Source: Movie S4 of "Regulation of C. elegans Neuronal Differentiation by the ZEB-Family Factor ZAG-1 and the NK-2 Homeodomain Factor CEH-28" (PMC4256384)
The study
The authors examine how the transcription factors ZAG-1 and CEH-28 contribute to differentiation of M4, a motor neuron of the pharynx (the muscular feeding pump). They use gfp reporters in mutants and film feeding movements, with and without drugs acting on neurons or muscle. Pharyngeal muscles make two kinds of movement: pumps (simultaneous contraction of the anterior and very posterior regions, opening the lumen) and peristalsis (a wave-like contraction along the isthmus, the narrow central region).

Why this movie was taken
It belongs to a set comparing wild-type and zag-1(hd16) null mutant L1 larvae, untreated or drug-treated. Here one zag-1(hd16) L1 was soaked for 20 min in 20 mM serotonin, which in wild type stimulates the MC and M4 neurons, and imaged on an agarose pad. Single panel, transmitted light (looks like DIC), no fluorescent marker. Recorded at 25 frames/s, played at 1/5 speed (5 frames/s). No printed clock or scale bar.

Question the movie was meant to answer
What movements, if any, do the different regions of the pharynx make in this mutant under serotonin?

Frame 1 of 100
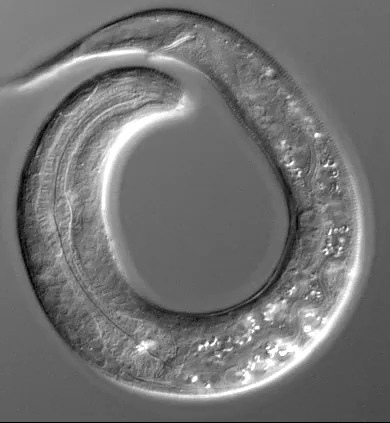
This is the feeding pump of a newly hatched worm, a muscular tube running back from the mouth through the corpus and narrow isthmus to the terminal bulb, whose cuticular grinder shows as a bright spot just ahead of the granule-rich intestine. The muscle filaments run radially, so contraction pulls the lumen open and relaxation lets it close. In wild type, MC neurons set the pace of pumps, in which the corpus, the anterior isthmus and the terminal bulb contract together. M4 drives posterior isthmus peristalsis, which carries trapped bacteria back to the grinder (PMC6499512). Serotonin stimulates both neurons, so soaking this zag-1 null larva asks whether its feeding circuit can still respond: pumping without peristalsis would point to a failure in M4, its output or the isthmus muscle it drives, while lack of either would suggest a broader defect in neurons or muscle.

At this instant the pharyngeal muscle appears relaxed. The lumen lining runs along the corpus as two soft, parallel lines and continues through the isthmus as a thin line, with no gaping segment. The muscle itself looks well built, with radial striations beside the lumen and a formed grinder, so gross absence of the pump is unlikely to explain a feeding failure. A single frame could simply fall between contractions, so it cannot yet reveal the serotonin response.

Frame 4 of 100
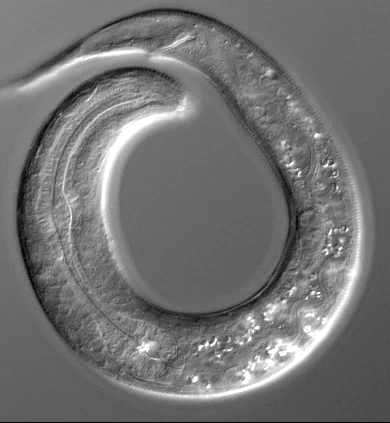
The pharynx is entering a pump, with its two ends moving together. Along the corpus, the cuticle-lined edges of the lumen become crisper and shift toward the outside of the body bend by the current frame, although they separate only slightly, and mainly at the rear of the corpus. In the terminal bulb, the grinder shifts and a bright edge appears just behind it. Radial muscle shortening would do both by pulling on the lining and turning the grinder plates. Corpus and bulb reach half of this change within the same 40 ms frame, which fits electrically coupled pharyngeal muscle firing together, so at least some muscle is able to contract in this mutant. One movement cannot show whether serotonin acting through MC triggered it or the muscle fired spontaneously.

The isthmus slides slightly backward as the corpus contracts, probably pushed or released along its length by the ends. Its posterior lumen stays a thin line with no travelling opening, so there is no peristalsis yet.

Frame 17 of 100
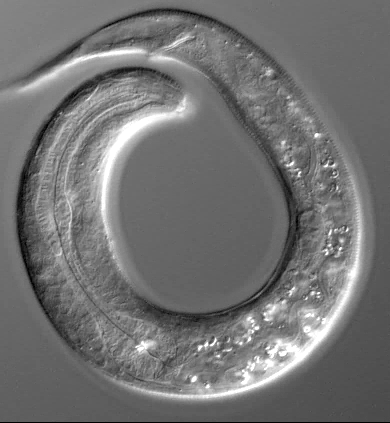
The pharynx completes one pump and returns to rest, and its front lets go before its back. The corpus stays contracted for about another 80 ms, then its lumen edges lose contrast and spring back within one frame. In that same frame, about 120 ms after the previous one, the terminal bulb reaches its strongest pull and the grinder plates form a wedge joined to the bright edge behind them. The plates are compact again about 80 ms later. The slightly backward-displaced isthmus recoils forward as the corpus releases. Both ends can therefore excite, contract and relax in the zag-1 mutant, but one pump cannot show that serotonin or MC drove it.

The posterior isthmus stays closed through the pump and for the roughly 320 ms of rest that follow. That would fit weak M4 output, but in untreated wild-type L1 larvae only about 14% of pumps are followed by peristalsis (PMC6499512), so more pumps are needed.

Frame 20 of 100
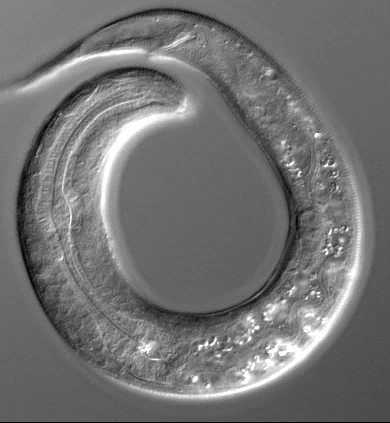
The pharynx starts a second pump, so the muscle is firing repeatedly rather than giving one isolated twitch. Over about 80 ms, the corpus lumen edges sharpen and shift as the radial filaments pull on the lining. In the terminal bulb, the grinder plates move slightly backward and the bright edge behind them returns, strongest in the current frame. Both ends begin within about one frame (40 ms) of each other, as expected if excitation spreads quickly through gap junctions. The isthmus again slides slightly backward as they contract.

This pump begins about 600 ms after the first, giving a rate near 1.7 per second. That rhythm could reflect serotonin acting through MC, but pharyngeal muscle can also pump without MC, and one interval without an untreated comparison cannot separate them.

The posterior isthmus kept its thin, closed lumen right up to this pump, so the first pump passed without visible peristalsis. That is compatible with weak M4 output, though a single missed wave is weak evidence.

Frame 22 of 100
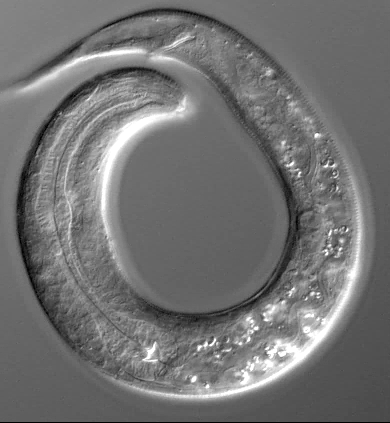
The terminal bulb muscle drives the second pump to full contraction while the corpus lets go. As the radial filaments around the grinder shorten, the compact cluster of plates swings into a sharp wedge within about 40 ms, and by 80 ms it is fully joined to the bright edge just behind it. This is the plate motion that would crush bacteria and pass debris toward the intestine, though no food is seen moving here. The delay from the pump's start matches the first, so the bulb's excitation and contraction appear reproducible in the mutant.

The corpus lumen is still held during the first 40 ms, but by the current frame its lining has lost its contrast and moved back toward the inside of the body bend. Where the corpus meets the isthmus, the wall springs forward and the kinked lumen straightens. This is the recoil of a junction that had slid backward, so the corpus has relaxed while the bulb is still pulling.

The posterior isthmus remains a thin, closed line. A wave, if M4 can produce one, would normally follow the pump, so this pump's test is still ahead.

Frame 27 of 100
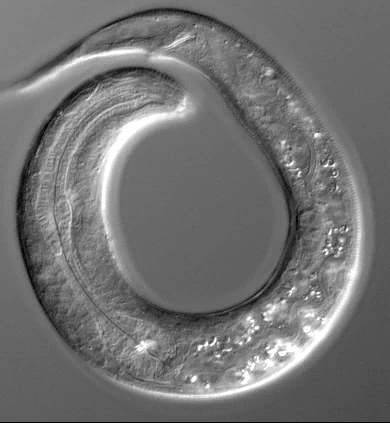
The terminal bulb muscle relaxes and ends the second pump. The grinder plates collapse from their wedge and swing forward, reaching their compact resting cluster in about 80 ms. They stay still for the next 120 ms, which suggests that the radial filaments release quickly once the muscle repolarises and calcium falls, though neither is visible here. The corpus had already let go before this interval, and only a little residual contrast fades from its lining. The corpus-isthmus junction stays in its recoiled, straighter resting shape. The bulb therefore relaxes after the corpus, as in the first pump.

The posterior isthmus lumen remains a thin, closed line during relaxation and the early rest, with no opening moving toward the grinder. A second pump without visible peristalsis again is compatible with weak M4 output, and isthmus muscle that cannot respond would look the same.

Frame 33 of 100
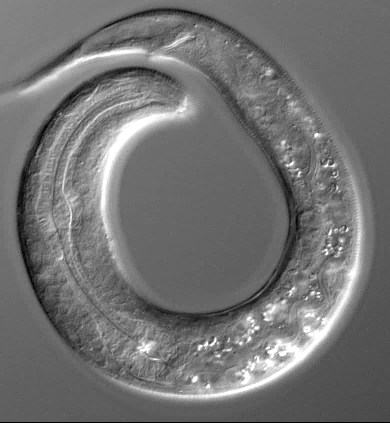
The pharynx rests after its second pump, then starts a third. The corpus lining stays soft and still for about 160 ms, then its lumen edges sharpen and shift outward over the next two frames as the radial filaments shorten. The terminal bulb joins within about one frame, with its grinder plates spreading and the bright edge behind them back. The front of the isthmus, just behind the corpus, also shows crisper lumen edges and slides slightly backward, which fits its normal share in the pump rather than a peristaltic wave.

This pump begins about 520 ms after the second, compared with about 600 ms before. The mutant muscle is therefore pumping repeatedly at somewhat under two per second, though serotonin acting through MC still cannot be separated from spontaneous muscle firing.

The posterior isthmus lumen stayed closed throughout the rest, so the second pump also passed without visible peristalsis. Two misses add a little to the case for weak M4 output, but do not settle it.

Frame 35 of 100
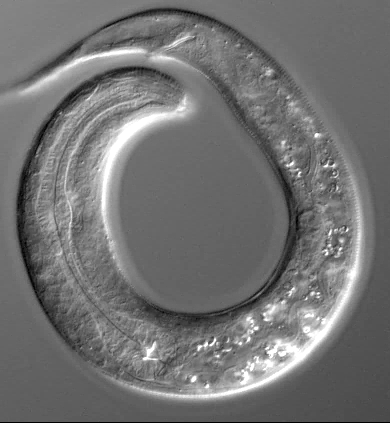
The terminal bulb muscle drives the third pump to its peak, matching the strongest phase of the second. As its radial filaments shorten, the grinder plates swing from a spread cluster through a partial tilt to a sharp wedge, which joins the bright edge behind it within 80 ms. Three similar strokes, the last two peaking 520 ms apart, suggest that excitation and contraction in the bulb work reliably without ZAG-1.

The corpus holds its contraction for the first 40 ms and has let go by the current frame. Its two lumen edges lose contrast and return together toward the inside of the body bend. The corpus-isthmus junction springs slightly forward and its kink straightens. Both repeat the second pump, so the front of the pharynx relaxes and recoils while the bulb is still at its peak.

The posterior isthmus lumen remains a thin line right up to the bulb, so this is still pumping without visible peristalsis. Whether a wave follows this pump is the next test of M4 output.

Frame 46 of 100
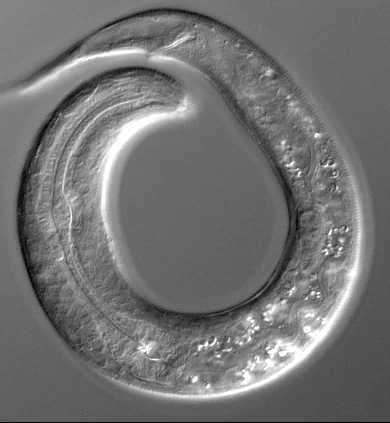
The pharyngeal muscle ends its third pump, rests and starts a fourth. Within about 80 ms of the bulb's peak, the grinder plates have collapsed from their wedge into the compact cluster, after a corpus that had already let go. Both ends then stay still for roughly 280 ms, as expected while the repolarised muscle waits for its next excitation. By the current frame the corpus lining has sharpened again, the front isthmus has slid backward, and the grinder is spreading with the bright edge behind it back, so both ends are contracting together.

This pump begins about 520 ms after the third, close to the spacing before it, so the mutant is now pumping at nearly two per second. That regularity suggests a working pacemaker, but MC driven by serotonin and the muscle's own rhythm remain possible sources.

The posterior isthmus lumen stayed a thin line through the whole rest, so three pumps have now passed without visible peristalsis. Weak M4 output would explain this, though unresponsive isthmus muscle is not excluded.

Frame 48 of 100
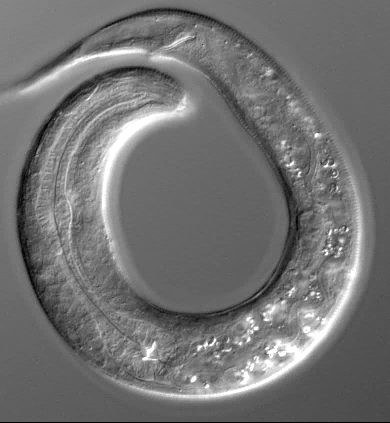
The terminal bulb muscle drives the fourth pump to full contraction, swinging the grinder plates from a spread cluster into a sharp wedge joined to the bright edge behind it. Most of the swing is done within 40 ms and the wedge holds for the next 40 ms, so excitation seems to recruit the radial filaments quickly and keep them shortened briefly. This peak falls about 520 ms after the third, the same spacing as between the second and third, so the mutant's pump rhythm is holding.

The corpus is still contracted when the wedge first forms, but relaxes during the 40 ms in which the bulb holds. Its lumen edges fade and return toward the inside of the body bend, the junction kink straightens, and the front of the isthmus recoils forward. The bulb therefore again outlasts the corpus.

The posterior isthmus lumen stays a thin line up to the bulb, even as muscle on either side contracts. Its stillness therefore looks regional rather than a general weakness of the pharynx, but the wait for a wave after this pump has only begun.

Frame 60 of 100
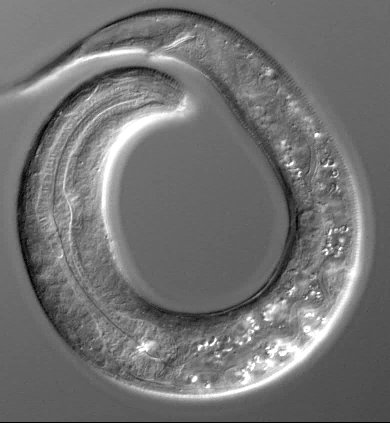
The pharyngeal muscle ends its fourth pump, rests, and begins a fifth. Within 80 ms of the peak, the grinder plates collapse from their wedge into the compact cluster, while the corpus is already slack. Both ends then stay nearly still for about 340 ms. In the current frame the corpus lumen edges are crisp again and the front isthmus has started to slide backward. The grinder has begun to move, although the bright edge behind it is not yet clear. The corpus looks further along, but this early phase resembles that of earlier pumps, and any lead is only a fraction of a 40 ms frame. The two ends therefore start together as far as this movie can resolve.

This pump begins about 600 ms after the fourth, against about 510-540 ms for the two intervals before it, so the rhythm is not perfectly fixed.

The posterior isthmus lumen stayed a thin line throughout the rest, so a fourth pump has passed without visible peristalsis despite serotonin. This fits lost M4 drive, though unresponsive isthmus muscle remains possible.

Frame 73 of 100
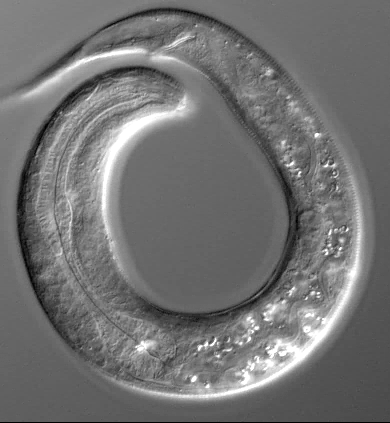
The pharynx completes its fifth pump and returns to rest. The corpus is fully contracted within about 40 ms, its lumen edges crisp, and holds for about another 80 ms. The terminal bulb reaches its wedge-like peak about 120 ms after the previous frame, while the corpus is still held. In the next frame the corpus lining springs back and the isthmus recoils forward as the plates start to leave their wedge. Another frame later the grinder is essentially compact, and both ends then stay still for about 300 ms. The corpus holds somewhat longer in this pump than in earlier ones, about 150 ms rather than 120-140 ms.

This peak comes roughly 610 ms after the fourth, against about 520 ms for the two intervals before it. Most of the extra time lies in the pause before this pump. That suggests variable pacing rather than slow contraction, although the source of the pacing, MC or muscle, remains unresolved.

The posterior isthmus lumen stays a thin line through the pump and this rest. A fifth pump without visible peristalsis keeps the defect regional, consistent with lost M4 drive or an isthmus muscle that cannot respond.

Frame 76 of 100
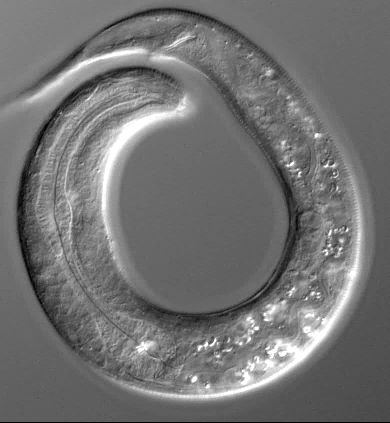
The pharynx is just beginning a sixth pump. The corpus lining stays soft for most of this interval and becomes only slightly crisper in the current frame, as expected when radial filaments start to pull on the cuticle. The grinder plates have moved by a similarly small fraction of their stroke, the bright edge behind them has not returned, and the corpus-isthmus junction has hardly started to slide backward. Neither end clearly leads, so this onset is consistent with excitation reaching corpus and bulb within one frame.

This onset comes about 680 ms after the fifth, the longest interval so far, so the rate has fallen to about 1.5 per second.

The posterior isthmus lumen remained a thin line through the rest, so the fifth pump also passed without visible peristalsis, still consistent with lost M4 drive or unresponsive muscle.

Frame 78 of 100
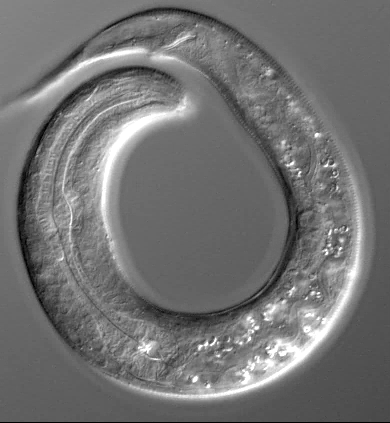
The sixth pump builds in the corpus and terminal bulb together. Within about 40 ms the bright edge behind the grinder sharpens. By 80 ms it is at its strongest, and the plates are spreading backward as the radial filaments around them shorten. Along the corpus the lumen edges turn crisp over the same two frames and shift further outward in the body bend. Neither end is ahead by as much as a frame, which fits fast electrical spread through coupled muscle.

The corpus-isthmus junction slides backward and its kink sharpens as the corpus contracts. The grinder has not yet swung into its wedge, so the bulb's contraction is still building.

Between these active regions the posterior isthmus keeps a thin, closed lumen. Excitation reaches the bulb without visibly opening this segment, as expected in a pump, so the test for M4-driven peristalsis comes afterwards.

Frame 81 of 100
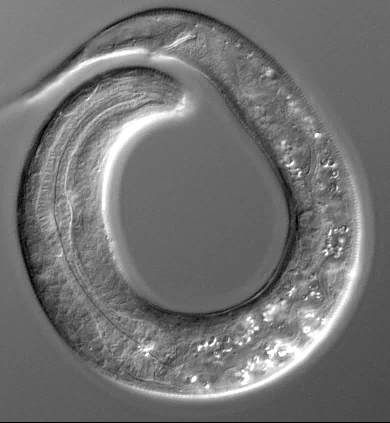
The terminal bulb muscle completes the power stroke of the sixth pump and begins to let go. As its radial filaments shorten, the grinder plates tilt within about 40 ms, then form the sharp wedge joined to the bright edge behind them by 80 ms. One frame later the plates are about halfway back to their compact cluster and the edge has gone. Release is therefore about as quick as the pull, consistent with rapid repolarisation and elastic recoil of the cuticle.

The corpus starts to release while the bulb peaks and is slack by the current frame, so the front again relaxes first. The corpus-isthmus junction, which had slid backward, recoils forward over the same two frames and its kink straightens, as in the earlier pumps.

This peak follows the fifth by about 670 ms, keeping the slower pace. The posterior isthmus lumen stays thin and closed, with no peristalsis yet.

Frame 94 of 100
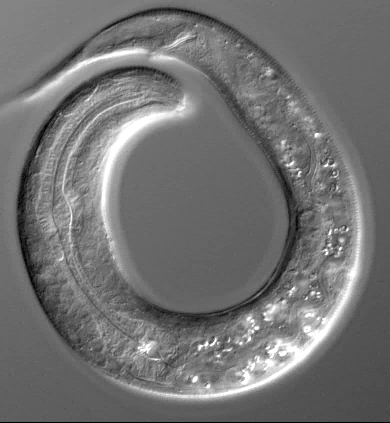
The pharynx finishes its sixth pump, rests and starts a seventh. Within 40-80 ms of the previous frame, the terminal bulb has let its grinder plates settle fully into their compact cluster. The corpus and the recoiled corpus-isthmus junction are already close to their resting state. Both ends then stay still for about 360 ms. By the current frame the corpus lumen edges are crisp, the junction has slid backward again, the plates are spreading, and the bright edge behind them is back. All this appears within 80 ms, too close to tell whether either end led.

This pump begins about 640 ms after the sixth, so the slower pace continues near 1.5 per second.

The posterior isthmus lumen stayed a thin line throughout the rest, making six pumps without visible peristalsis. That pattern is what lost M4 drive would give, but a drug that excites the muscle directly would be needed to show that the isthmus can still respond.

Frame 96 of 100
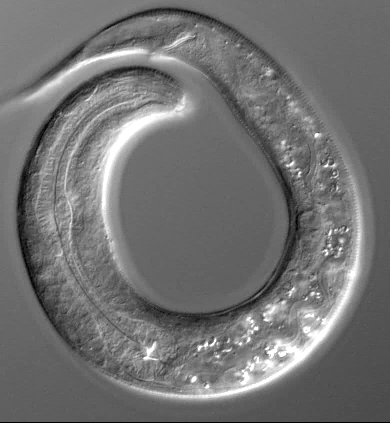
The terminal bulb muscle drives the seventh pump to full contraction. As its radial filaments shorten, the grinder plates pass through a partial tilt within 40 ms and form the sharp wedge joined to the bright edge behind it by 80 ms, the same stroke as in earlier pumps. The corpus is already releasing at this peak: its lumen edges fade and return toward the inside of the body bend, and the junction recoils forward as its kink straightens.

This peak follows the sixth by about 640 ms. Peak spacing has stayed within about 510-670 ms, averaging 1.7 pumps per second, or 100 per minute. Untreated wild-type L1 larvae in bacterial suspension pump about 218 times per minute, while eat-2 mutants, which lack the receptor for MC input, manage about 30-70 (PMC6499512). The mutant may therefore have some MC drive, though the conditions differ.

The posterior isthmus lumen remains a thin line at this peak. In the same wild-type larvae peristalsis follows about 14% of pumps, so its absence after six completed pumps is only weak evidence for lost M4 output.

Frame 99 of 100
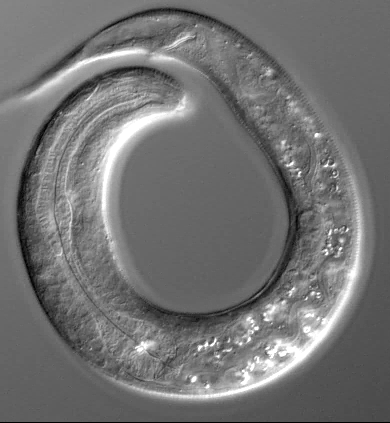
The terminal bulb muscle lets go at the end of the seventh pump. The grinder plates leave their wedge and swing forward, partway within the first 40 ms, and settle into a compact cluster by 80 ms. The lumen behind them reappears as a thin dark line running toward the intestine, probably because the radial filaments no longer hold the back of the bulb open. The corpus had nearly finished releasing by the start of this interval and only completes it now, with the junction settled in its recoiled resting position.

The posterior isthmus lumen stays thin and closed 120 ms after the bulb's peak. In the companion wild-type larva under serotonin, the one isthmus wave appears within about 80 ms of corpus closure, so a similar wave should already be visible here.

The movie shows a zag-1 mutant whose corpus and bulb contract repeatedly and together under serotonin, without visible isthmus peristalsis. This fits lost M4 output with the pumping machinery intact, but M4 itself is not seen, and this movie alone does not test whether the isthmus muscle can respond.

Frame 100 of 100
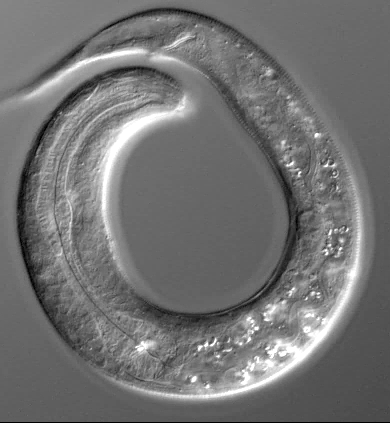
The pharyngeal muscle stays relaxed as the movie ends, with no visible change over this last 40 ms. The corpus lining keeps its soft, closely paired edges, the junction is unchanged, and the grinder remains a compact cluster. This is the pause after the seventh pump, when the muscle has probably repolarised. Earlier pauses lasted roughly 300-460 ms, so the stillness does not mean pumping has stopped.

The posterior isthmus lumen is still a thin line about 160 ms after the bulb's peak. That covers the time in which the companion wild-type larva shows most of its wave, so the seventh pump probably lacks one too, although a late wave cannot be excluded. Six full cycles without a wave are only weak evidence on their own: if waves followed 14% of pumps at random, as in untreated wild-type L1 larvae (PMC6499512), six misses would occur about 40% of the time. The zag-1 larva therefore clearly pumps under serotonin, while lost M4 drive remains the favoured but unproven reason for its quiet isthmus.

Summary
The pharynx feeds by shortening radial muscle filaments, which pull on its cuticle-lined lumen and turn the grinder plates. In this zag-1 null larva under serotonin, the muscle contracted seven times in 4 s. Terminal bulb contraction peaked at about 0.24, 0.84, 1.36, 1.88, 2.48, 3.16 and 3.80 s, averaging 1.7 pumps per second. In each pump, the corpus lining sharpened and shifted, with slight parting mainly at its rear, while the grinder began to spread within the same frame. The corpus stayed contracted for about 120-160 ms, and its release came one to two frames before the grinder's return. The grinder wedge collapsed within about 80 ms. The isthmus slid slightly backward during each contraction and recoiled when the corpus let go. Near-simultaneous onset at the two ends fits electrical spread through coupled muscle, although voltage was not measured. The posterior isthmus lumen stayed a thin line during pumps and rests. In wild type, M4 drives the wave that opens this segment, so its stillness fits lost M4 output alongside working pump muscle.

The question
The movie answers the question clearly for the terminal bulb and partly for the other regions. The bulb pumps repeatedly, as its resting grinder (frames 1, 27, 100) and contracted grinder (22, 35, 48, 63, 80, 96) show. The corpus contracts with it, seen best by comparing frames 27 and 33, but its opening is subtle in this focal plane. The anterior isthmus probably joins the pump (frame 33). No posterior isthmus peristalsis is visible in six full cycles and the first 160 ms after the seventh peak. The companion wild-type larva under serotonin shows how obvious a wave can be: after its second pump the isthmus gapes and the opening moves to the grinder over about four frames. Because only about 14% of untreated wild-type L1 pumps are followed by a wave (PMC6499512), six misses alone are weak evidence. The companion arecoline movie of another zag-1 larva shows isthmus contractions after both pumps, so mutant isthmus muscle can respond to direct stimulation. That favours missing M4 drive. The companion untreated zag-1 larva also pumps seven times in a clip of the same length, so this pair shows no obvious increase in rate by serotonin, with only one short clip of each.

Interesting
1. Corpus and bulb start within a fraction of a frame of each other, but the corpus releases first in all seven pumps, by about 25-65 ms (frames 6-9, 21-24, 34-37). Bulb muscle may have a longer action potential, or the grinder may be slower to return mechanically. The order is secure; the cause is not. Fast calcium or voltage imaging in both muscles, with wild type alongside, would test this.

2. Pump intervals vary between about 510 and 680 ms, mostly through the pause, while the stroke changes less. The corpus also holds slightly longer in the fifth and sixth pumps. The spread is secure, but six intervals cannot show a pattern. Longer electropharyngeogram recordings of treated and untreated larvae, including MC-ablated ones, would show whether MC or muscle sets it.

3. The isthmus and corpus-isthmus junction slide backward and the junction kink sharpens while the corpus contracts (frames 20, 33, 46). They spring forward when it lets go (22, 35, 48). Corpus muscle that shortens radially may lengthen and push the isthmus back. The direction is clear, the mechanism a guess. Tracking marked muscle boundaries in wild type and zag-1 would show whether the motion depends on the mutation.

